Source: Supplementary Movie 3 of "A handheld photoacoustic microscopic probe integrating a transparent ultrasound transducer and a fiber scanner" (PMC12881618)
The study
The authors build a small handheld photoacoustic microscope, in which absorbed laser pulses produce ultrasound that is detected to form an image, and test it on blood and lymphatic vessels in living rats and mice.

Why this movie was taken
It tests whether the probe is fast enough to follow a drug response. The ear of an anaesthetised 6-week-old BALB/c nude mouse is imaged with the probe fixed to a stage: a 30 s baseline, then intravenous injection of 5 µg epinephrine (time 0), then 210 s more. No label is added; 532 nm light is absorbed by haemoglobin. Left: maximum amplitude projection of each volume, one per 1.5 s, in a black-red-yellow-white scale (brighter = stronger signal); the round field is about 2.6 mm across. Green arrow, macrovessel (>100 µm); blue arrows, microvessels (<100 µm). Right: graph of vessel density (%) against time for total (black), macro (green) and micro (blue) vessels; the yellow vertical line probably marks the current time. Clock from -30 to 210 s, though the graph axis stops at 180 s. Scale bar 500 µm.

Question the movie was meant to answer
Do the ear's blood vessels change after epinephrine, how soon, and does this differ between large and small vessels?

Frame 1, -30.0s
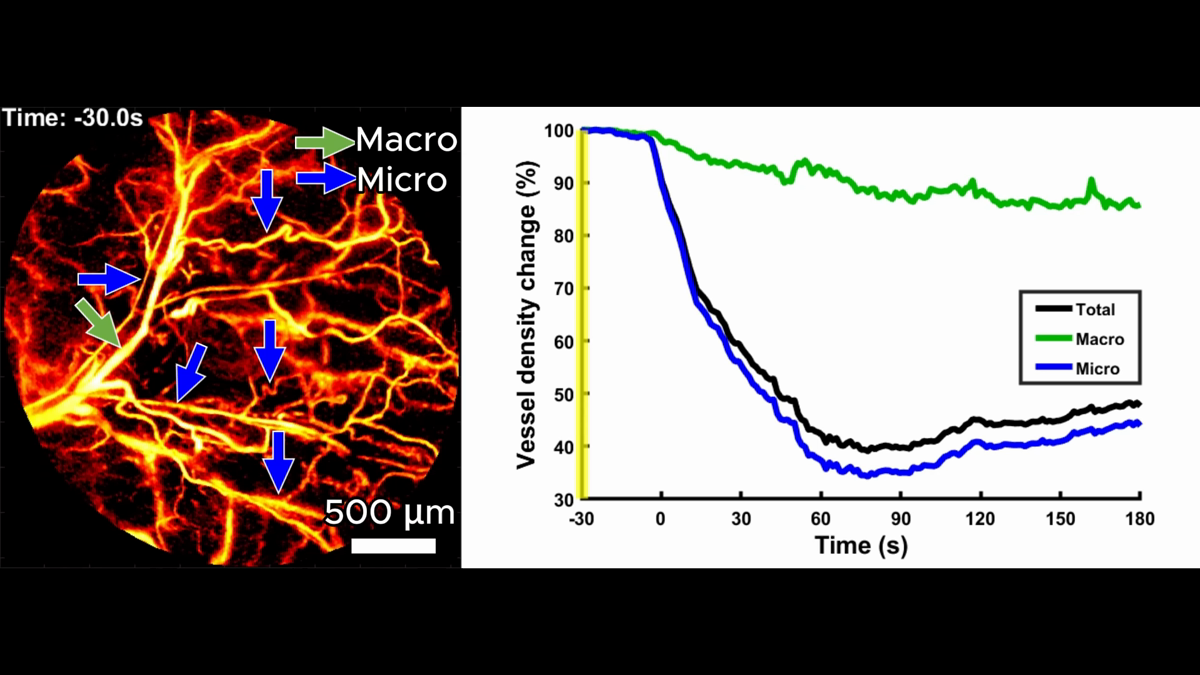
The ear skin of this mouse is fed and drained by a branching vascular tree, and haemoglobin in its red cells supplies the contrast, so the image maps where blood is rather than vessel walls or flow speed. A trunk classed as macro runs up from the ear's vessel root and gives off tapering, winding branches that interconnect toward the far side; along its clean stretches its core is only about 50-75 µm wide at half height, and it exceeds 100 µm mainly near the root, where branches join it. A thinner vessel marked as micro runs beside the trunk; such pairing is typical of an artery with its vein, so the wide trunk is probably the vein and the slender companion the artery, though one wavelength cannot prove it.

In skin generally, smooth muscle around arteries and arterioles sets their calibre under sympathetic control, with veins less muscular. Injected epinephrine should act on alpha-adrenergic receptors there, raising calcium and contracting the muscle; the experiment asks how fast, and in which vessels, blood content then falls.

Now, 30 s before injection, the bed is well filled: trunk and fine branches are continuous and strongly absorbing, and a diffuse signal between them probably comes from unresolved small vessels. Both size classes sit at their 100% reference. Anaesthesia probably favours this open state by lowering sympathetic tone, leaving ample room for constriction.

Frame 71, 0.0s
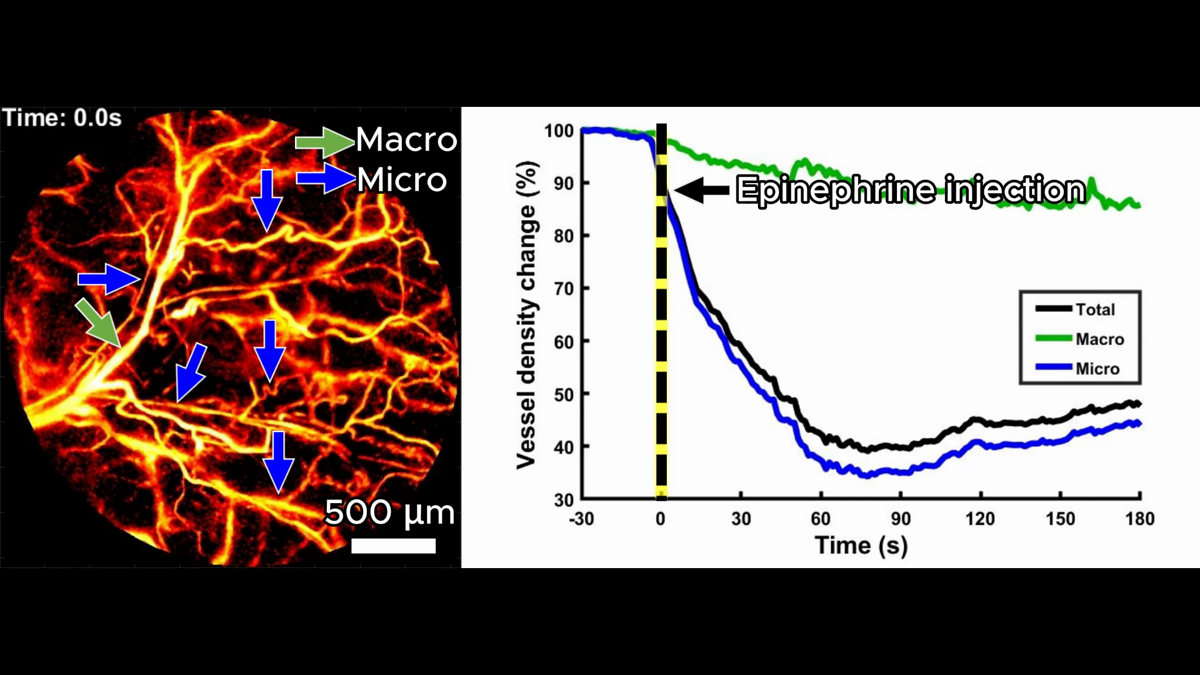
The ear's vessels hold a steady tone for most of the baseline, then the probable supply vessels begin to constrict just before the marked injection. From -30 to -4.5 s the trunk, its slender companion and the fine branches keep their signal within a few percent, with no large spontaneous vasomotion. From the -3 s volume, the companion, the long straight branch crossing mid-ear and the straight branch from the vessel root all dim, and by 0 s they have lost roughly 10-20% of their contrast. The trunk and the winding branches are unchanged.

The density traces agree: micro falls from about 98% at -5 s to near 91% as epinephrine is marked as entering, while macro is still near 98%. The fall is therefore a real, selective loss of blood, not smoothing of the trace.

Intravenous drug must first pass through the heart and lungs, which takes a few seconds in a mouse, so this cannot be its effect if the mark is exact. The injection probably began several seconds earlier than marked; a sympathetic reflex to handling or to the needle is also possible. The onset delay cannot be read from the mark.

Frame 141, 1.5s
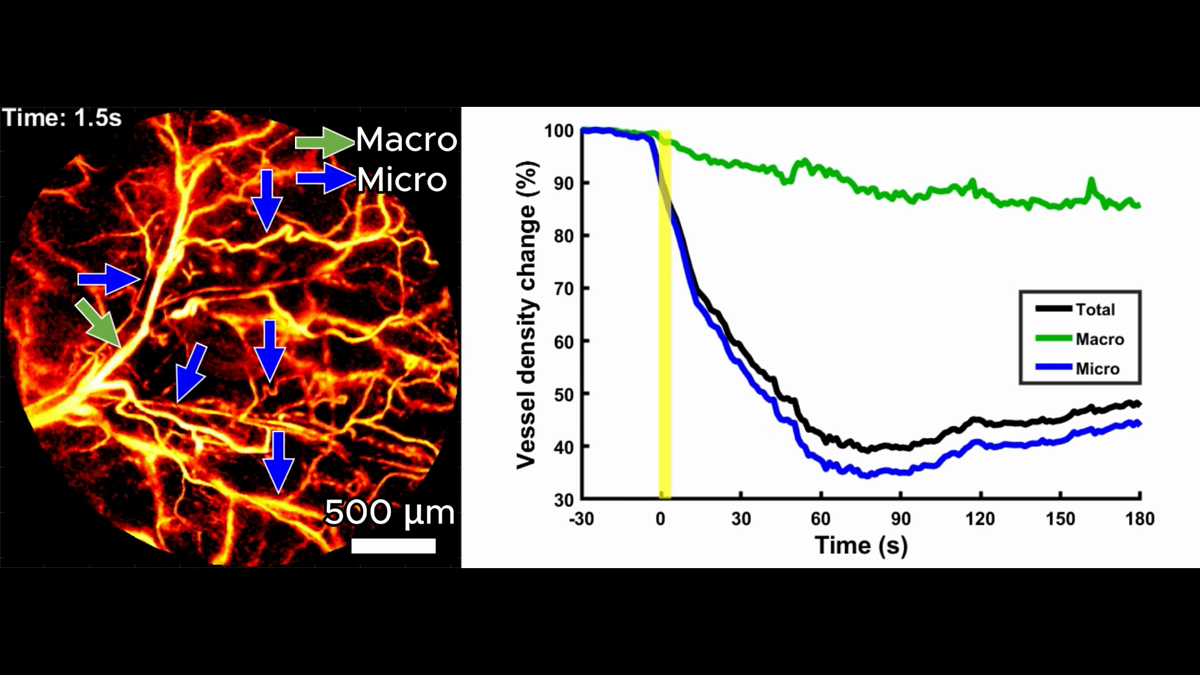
The ear's probable supply vessels are constricting fast: within this single 1.5 s volume the slender companion, the long straight mid-ear branch and the straight branch from the vessel root all dim again, to about 60-80% of their baseline contrast. They are still traceable along most of their length. The trunk and the winding branches have not changed, so the loss is confined to one set of vessels rather than spread over the whole bed.

That selectivity fits contraction of arterial muscle, with the vessels on the venous side not yet short of blood. The micro trace continues down without a new break, from about 91% to 88%, while macro stays near 98%. A mouse's blood takes several seconds to circulate once, and smooth muscle needs further time to shorten after receptors bind, so a response already this advanced strengthens the idea that drug entered before the marked time. A reflex constriction would look the same.

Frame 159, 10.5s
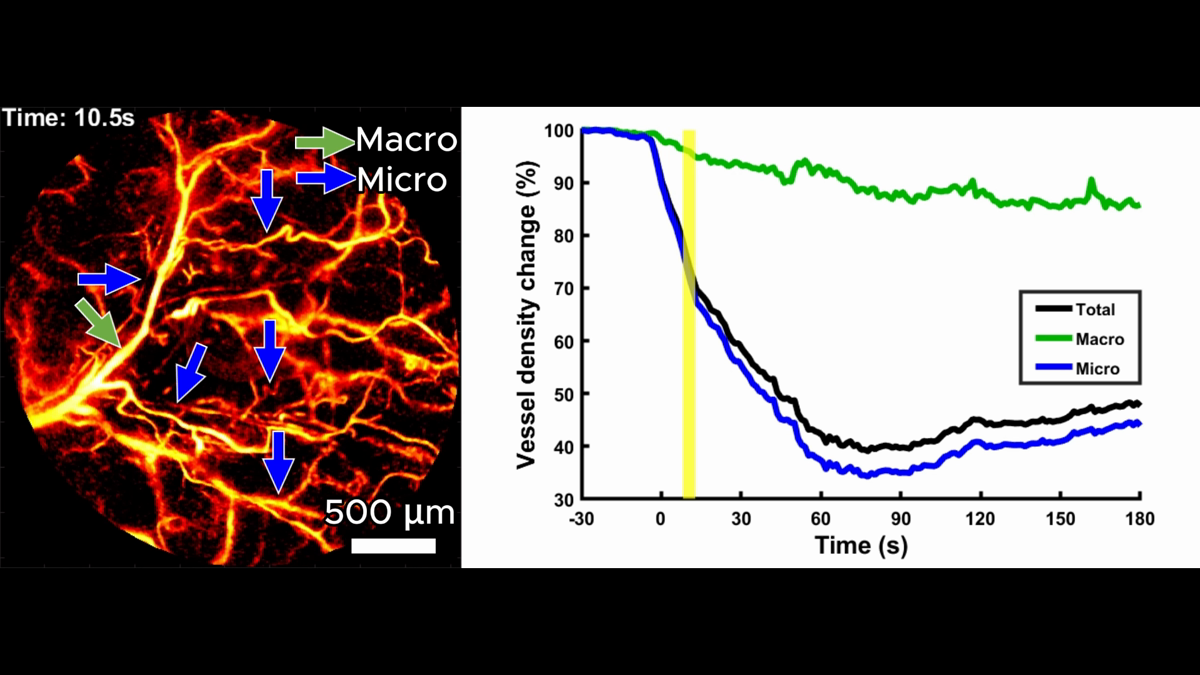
The ear's probable supply vessels finish their first, steep constriction, and only then do the vessels beyond them begin to empty. By 4.5-6 s the slender companion and the long straight mid-ear branch are broken traces at well under half their baseline contrast, and the thin marked branch leaving the vessel root is dim and interrupted. At 6 s the winding branch marked beyond the trunk, similar in strength at baseline, is still full. It dims only from about 9 s, while the small zigzag and loops toward the far side fade from about 4-6 s and the haze near the vessel root thins. The micro trace falls steeply to about 72-73%, against about 96% for macro.

This order, straight vessels first and winding ones several seconds later, fits alpha-adrenergic contraction of arterial muscle followed by drainage downstream, and it strengthens the artery-vein reading. The straight mid-ear branch and the companion regain a little signal by 10.5 s, so some blood probably pushes back in as arterial pressure rises or the first contraction eases.

A weakened signal means less haemoglobin, not proven closure. A general loss of sensitivity is unlikely, because equally thin winding vessels were spared at first and the background noise did not change.

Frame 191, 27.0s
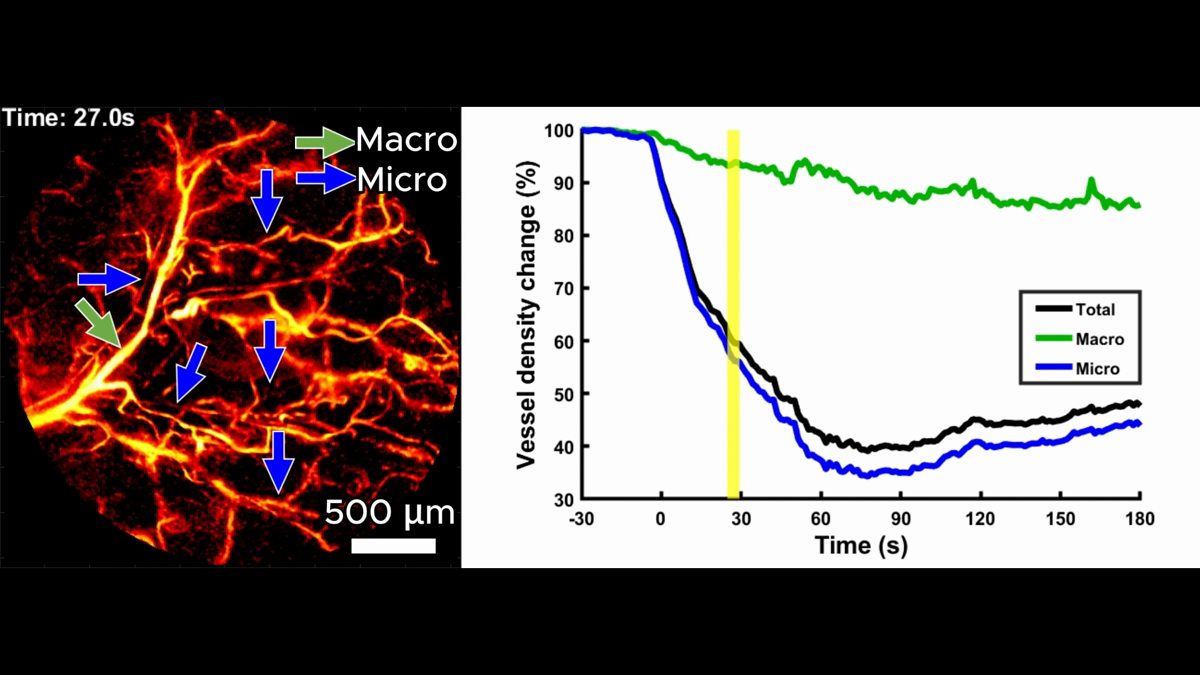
The ear's small vessels keep losing blood, but more slowly, as though a fast first constriction has given way to gradual emptying. The micro trace drops to about 67% by 13-14 s, then its slope falls to roughly half or less and it reaches about 57% now. The slender companion stays faint, so the newer loss is mainly elsewhere: winding branches toward the far side become thinner and dimmer, some fine ones look broken, and the haze near the vessel root thins.

Arterial muscle probably contracted within the first seconds, and the beds downstream now drain into the veins with little refilling. Continued contraction as epinephrine recirculates could give the same slowing, and blood content alone cannot separate the two. The trunk remains full, with macro density near 93-94%, as expected of a vein with less muscle that still collects blood. A strongly absorbing vessel can also lose some blood without dropping out of a density count, so its stability may be overstated.

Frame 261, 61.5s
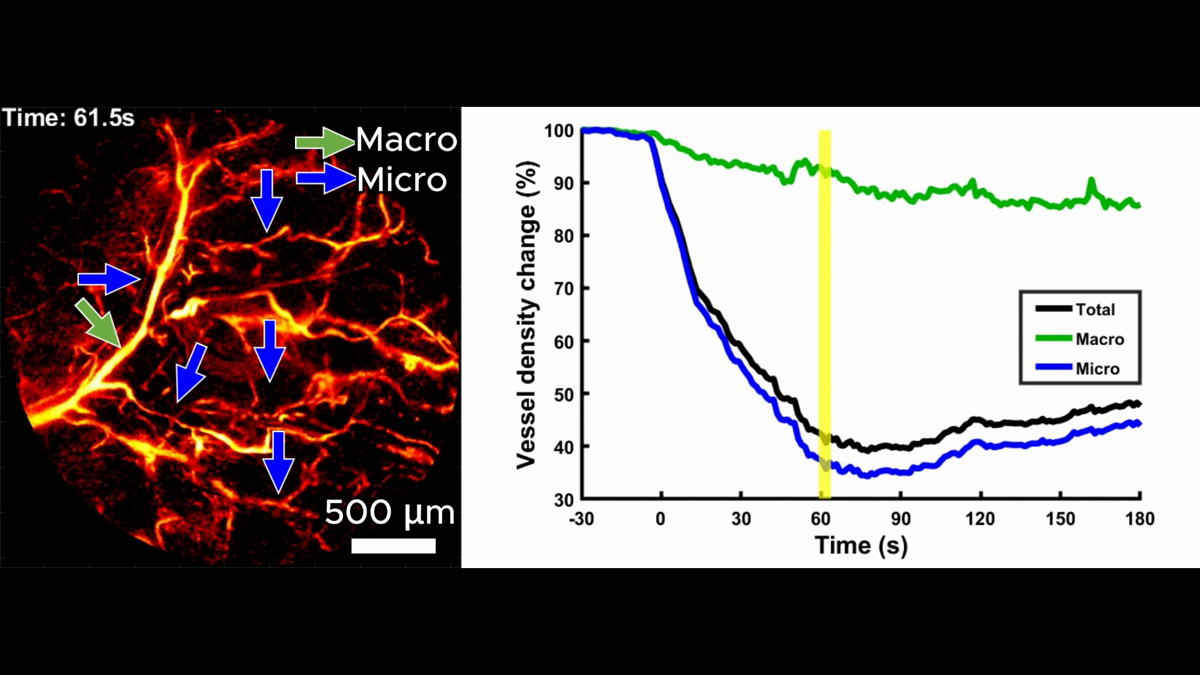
The ear's small vessels go on emptying, and the loss only begins to level off at the end, so constriction is outlasting the drug's first passage. The micro trace falls from about 57% to 36% over these 34 s, in small steps, and flattens after about 55 s. The straight branches, already thin, fade further after small fluctuations. The larger new loss is downstream: the marked branch farthest from the trunk fades to about 40% of its baseline signal, and several fine cross-connections and loops toward the far side become faint or broken.

One thick winding vessel near the root does the opposite. It had dimmed slightly, but between about 35 and 45 s it returns to its baseline signal, while the narrower branch joining it to the root keeps fading. Blood is probably being redistributed and held in this vessel as outflow slows, which suits a collecting vein. Circulating epinephrine probably keeps arterial muscle contracted meanwhile.

The trunk stays continuous, with macro density near 92% and its own signal just under a tenth below baseline. The macro dip to about 90% near 48 s and rebound to 94% are brief; the rebound overlaps a micro drop, so blood shifting into veins is possible, but changing size classification or noise could explain it too.

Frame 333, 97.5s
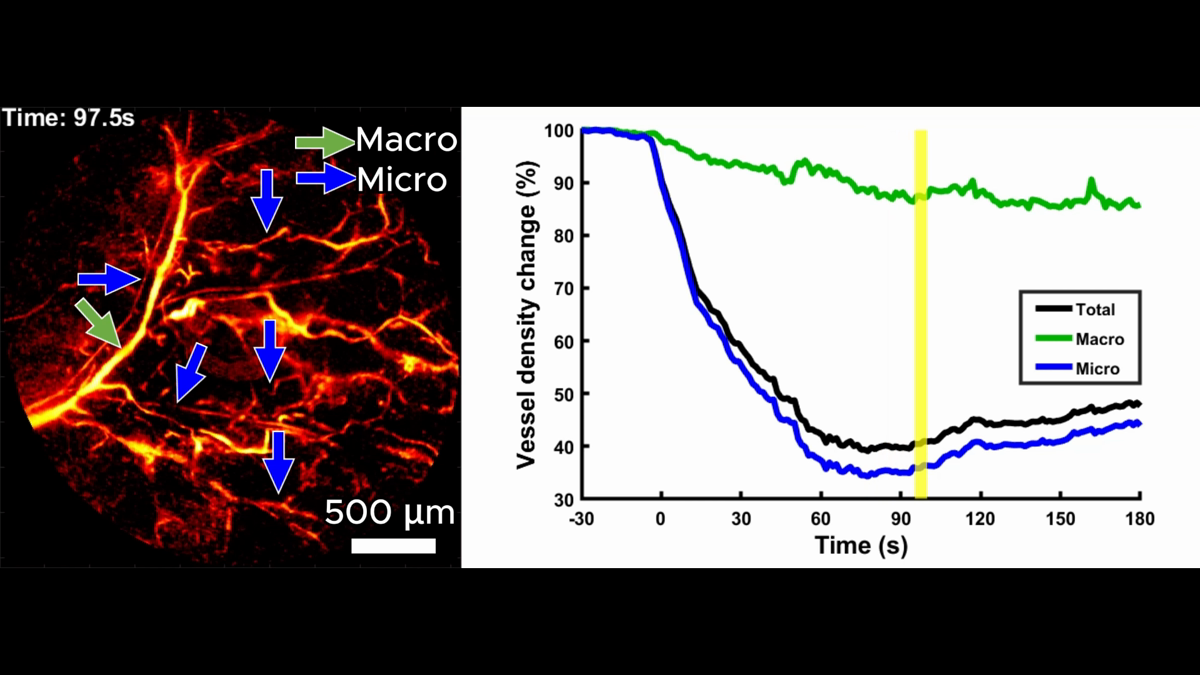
The ear's small vessels reach their emptiest state and begin to turn around, probably because arterial muscle is starting to relax. The micro trace bottoms at about 34-35% near 78 s, stays almost flat for some 15 s, then edges up to about 36%. From about 80 s, the long straight branch crossing the mid-ear becomes more continuous, though it still fluctuates, and by 97.5 s the slender companion beside the trunk and a thin straight branch from the vessel root are again traceable. The small zigzag in mid-ear, almost invisible since about 40 s, reappears in part from about 95 s, so a little blood already reaches some fine vessels. Several winding branches and cross-connections stay thin or dim further, so refilling in some vessels offsets loss in others.

Straight vessels refilling before winding ones strengthens their reading as arterial. Epinephrine is cleared quickly by uptake and enzymes, so falling receptor drive is a likely cause; raised blood pressure pushing arteries open could contribute.

Macro density falls from about 92% to 87-88%, mostly before 85 s, and the trunk, though continuous, dims to about 14% below its baseline signal. Reduced inflow from the emptied beds could explain this delayed, small loss; mild venous constriction is also possible.

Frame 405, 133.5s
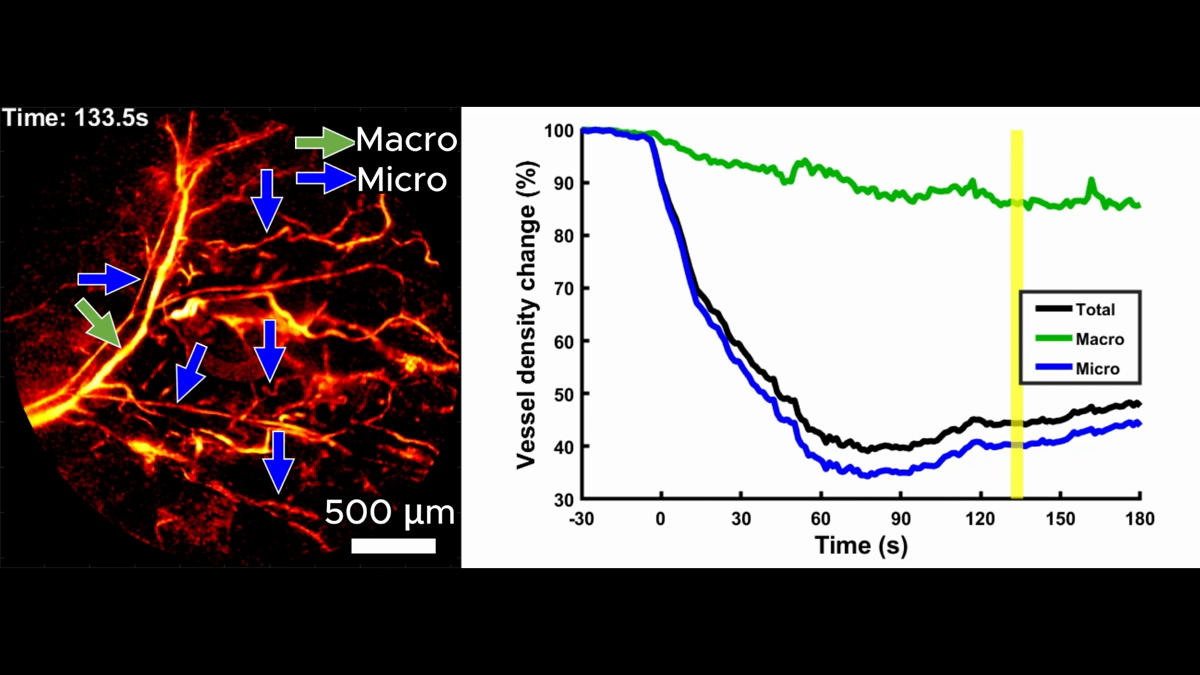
The ear's arterial side is reopening while much of its collecting network stays underfilled. The slender companion regains a continuous outline beside the trunk, clearest from about 109 s. The thin straight branch from the vessel root and the long straight mid-ear branch likewise strengthen and become continuous over greater lengths. A little of this blood passes on: a loop toward the far side regains about half its baseline signal by 114-124 s, and the mid-ear zigzag holds its partial return. Several winding branches stay thin, and those near the root dim further. This order supports the artery-vein reading: supply vessels relax first, and most of the bed beyond them refills only in patches.

The micro trace rises from 36% to about 41% by 117 s, then holds near 40% while the straight vessels continue to fill. Their gains are probably offset by losses in winding vessels, so one density value hides opposite responses. Falling epinephrine is the likely cause of relaxation; local dilators built up during low flow could add to it.

The trunk is at its weakest near 100-105 s, about 14% below its baseline signal and slightly narrower, and then starts to recover. Macro density nevertheless settles near 86% after a brief peak of about 90%, consistent with venous return still being reduced.

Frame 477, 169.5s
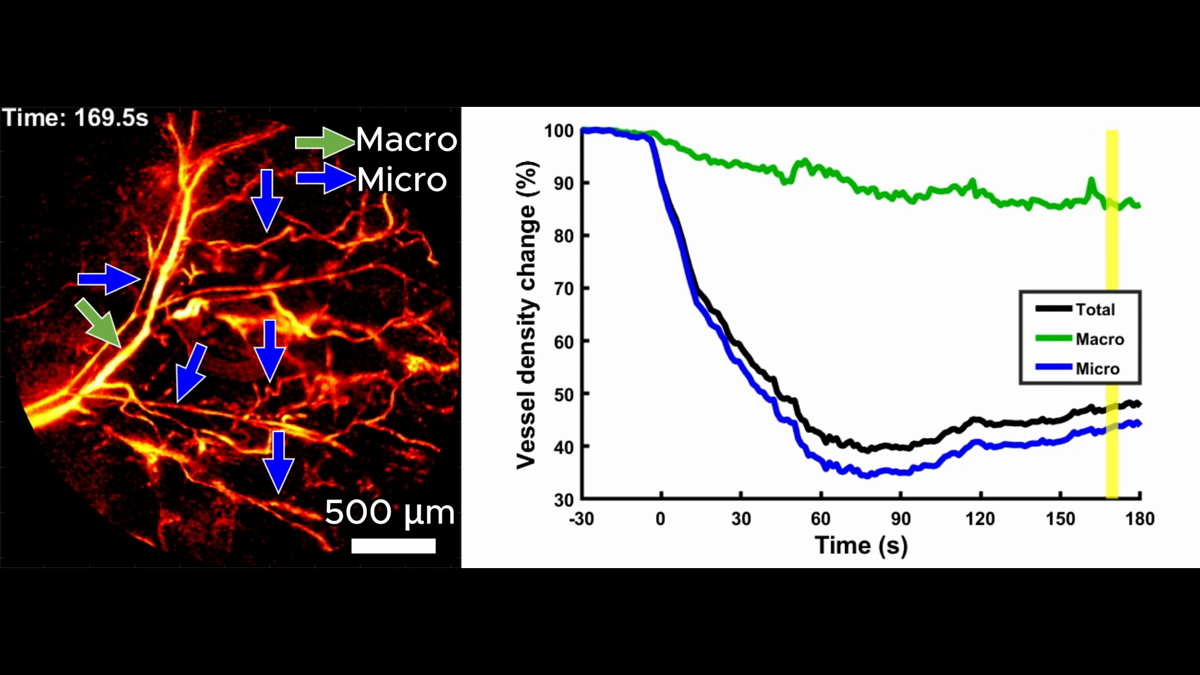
The ear's supply vessels go on refilling, and more of the finer network beyond them follows. The slender companion and the long straight mid-ear branch strengthen further and stay continuous toward the far side. From about 145-150 s the small zigzag in mid-ear becomes much easier to trace, close to its baseline signal near 155 s though unsteady afterwards, and the marked branch farthest from the trunk also fills in. The micro trace matches this: nearly flat at 40-41% until about 150 s, then up to about 43-44%. Some winding vessels still lose signal, notably those toward the far side and a thick one near the root.

Arterial muscle is probably still relaxing as epinephrine clears, so enough blood now passes through the capillaries to refill some vessels downstream. The delay supports the earlier idea that supply reopens before collection, though vessel identity remains inferred. Recovery is far slower than the initial loss and most of the missing density has not returned, suggesting persistent tone or slow refilling.

The trunk's own signal recovers by about half of its loss, yet macro density stays near 86%. Its brief jump to about 90% near 162 s has no matching rise in the trunk's signal; for that one volume a vessel alongside the upper trunk merges with it, so a size-classification change is likelier than venous filling.

